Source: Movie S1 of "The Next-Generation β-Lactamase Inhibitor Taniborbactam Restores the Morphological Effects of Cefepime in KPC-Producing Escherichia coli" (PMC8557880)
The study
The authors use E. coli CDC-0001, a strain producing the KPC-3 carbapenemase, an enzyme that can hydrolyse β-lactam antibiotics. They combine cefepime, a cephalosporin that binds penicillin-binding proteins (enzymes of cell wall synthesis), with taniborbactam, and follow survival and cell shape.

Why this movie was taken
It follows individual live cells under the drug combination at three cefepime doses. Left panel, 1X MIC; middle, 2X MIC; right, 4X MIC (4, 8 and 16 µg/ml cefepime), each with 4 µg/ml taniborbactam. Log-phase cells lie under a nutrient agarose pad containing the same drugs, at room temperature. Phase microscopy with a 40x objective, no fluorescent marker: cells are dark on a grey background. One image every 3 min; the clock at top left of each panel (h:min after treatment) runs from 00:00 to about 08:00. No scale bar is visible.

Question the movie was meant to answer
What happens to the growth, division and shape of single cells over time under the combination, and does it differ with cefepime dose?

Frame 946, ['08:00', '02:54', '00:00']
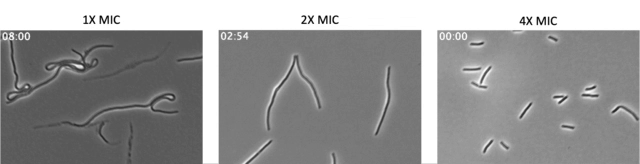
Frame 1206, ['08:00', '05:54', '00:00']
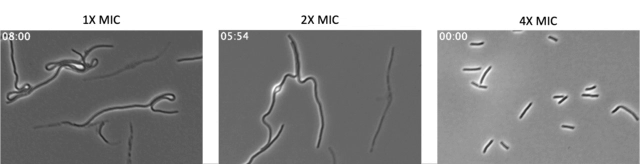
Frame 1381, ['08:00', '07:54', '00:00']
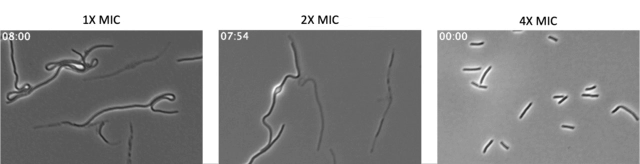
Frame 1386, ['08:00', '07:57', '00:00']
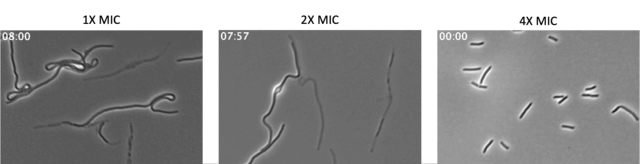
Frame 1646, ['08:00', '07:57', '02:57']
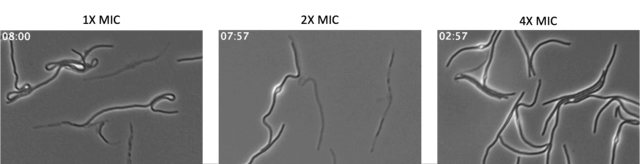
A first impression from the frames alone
Two kinds of swelling with different fates: bright and long-lived, or dark and quickly bursting. Seen: the 1X swelling at 03:27 and the 4X edge swelling at 03:39 are broad and dark and are gone within about 15 min. The 2X swellings and the upper 4X swelling are strongly bright or bright-rimmed in phase, and last from about two to more than four hours. The left 2X one remains at 07:57 beside dark arms. Inference: dark swellings may be cytoplasm pushed through a wall opening, while bright ones may be enlarged periplasm or a locally thickened body with partly separated cytoplasm. Periplasmic bulging and cytoplasmic bulging would be different failure stages, so optical type may predict time to lysis where the mere presence of a bulge does not. Thick objects and focus can also turn bright in phase, so this is not settled.

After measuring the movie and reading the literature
Bright swellings persist; dark swellings soon burst
In drug-treated, filament-shaped E. coli, all 3 large dark swellings seen ended within 9 to 48 minutes, while 9 of 10 scored bright swellings lasted at least about 100 minutes; because the bright ones were partly picked for lasting, and light areas came just before 2 of the 3 dark ones, this does not show two separate kinds or that brightness predicts bursting.

What is missing comes first. No one can see from phase contrast what fills these swellings, the classes were assigned with the outcome visible, and the S5 bright cases were picked from late frames, which favours long-lived ones. Prediction of lysis and periplasm versus cytoplasm are therefore untested.

What is seen is clear enough. Cells filament under cefepime with taniborbactam and swell at local sites. Three independent dark swellings were found. In the 1X panel one appears between two images at 03:27 and is gone at 03:39; at the 4X edge one lasts 12-18 min; in Movie S5 one lasts 42-48 min. All three end within 48 min, so the first reader's 15-min limit holds for at most two. Ten bright swellings were scored. Nine lasted about 100 min or more, including 2X left for at least 4.7 h and 4X lower right for at least 5 h. The tenth lysed after at least about 30 min and can overlap the dark range. Four of ten lysed, six were still present when filming ended.

Several results count against two clean kinds. A light patch or flare precedes two of three dark swellings. Against the opposite view, that bright always turns dark, none of the four lysing bright swellings showed a dark frame. A pale round body at 4X fits neither class. Unswollen filament sites brighten too, and a dark-rimmed lens is clearly resolved in only two of ten. Thicker ghosts at three bright sites after lysis argue that those were real bulges, not only bends out of focus.

My reading, inferred, is that these are states of one weak wall site, sometimes successive: a small low-density bulge that can hold for hours, and a larger cytoplasmic bulb that bursts soon. Size explains the dark class almost as well.

The repeat is partial: S5 contains the same 1X cells plus new ones, and controls were tested only for dark blobs in some panels.

The paper circles the 1X dark swelling in Fig. 3B, shows midcell spheres in Fig. 4, says lysis follows within minutes, and describes short-lived light voids. It does not, in what I read, report light swellings lasting hours. The nearest opened study gives cephalexin bulges a mean life of about 3 min. What remains is a modest correction: in these cells, a swelling often does not mean lysis within minutes.

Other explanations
1. Two separate routes fixed at onset, periplasmic or cytoplasmic (first reader), about 0.25. For: lifetimes of 3 dark and 9 of 10 bright do not overlap; 4 of 4 lysing bright ones skipped a dark frame. Against: light area before 2 of 3 dark; 1 bright case may overlap; selection for persistence.
2. Kinks out of focus or added halos, about 0.15 as the whole account. For: many bright spots lie at bends, and unswollen sites brighten. Against: adjacent arms stay sharp, 2 of 10 resolve as a lens for hours, three ghosts are thicker at the spot. Likely explains part of the brightness.
3. Size alone, about 0.13. For: all 3 dark ones are large. Against: 4X upper grew brightest without darkening. Size and contrast cannot be separated with 3 dark cells.
4. Splice, repeat or scaling artefact, about 0.02. No repeated frames in S5; the 1X event is in two files.

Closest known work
Nearest opened: PMC8372035 (passages). Cephalexin-filamented E. coli bulge in seconds, swell over minutes, then lyse; mean bulge lifetime about 3 min, tens of minutes under hyperosmotic shock. Same: bulge then burst. Differs: the passages read treat one bulge type and give no light bulge lasting hours. PMC8557880 (source, opened): quick-lysing bulges and transient voids. PMC12081710 (passages): saccharin causes filaments, growing bulges, lysis and ghosts; no two optical types in the passages read. PMC7082316, PMC9111525, PMC10333910: search openings only. From memory, not opened: Yao, Kahne and Kishony 2012 and Chung 2009, which may already hold the periplasmic/cytoplasmic idea. Left as new: in this drug pair, 9 of 10 scored light swellings lasting about 100 min to over 5 h, against the source's 'within minutes'.

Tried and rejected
Automatic bright tracking in S5: 725 tracks, mostly halos and clock digits, dropped. Lysis detector: 8 events, visible ones missed, so no rate is given. Dark-blob detection recovered the known 1X event and one new true case; other hits were the clock, ghosts or crossing filaments. Panel-maximum brightness failed as a control: taniborbactam alone reached 3.19, above the 2.75 of the treated panels. Bright S5 sites y440 x383 (loop halo), y15 x228 and y630 x125 (edge), y602 x113 (coil) were left out of the 10. No micrometre sizes: no pixel size. A control contact sheet failed.

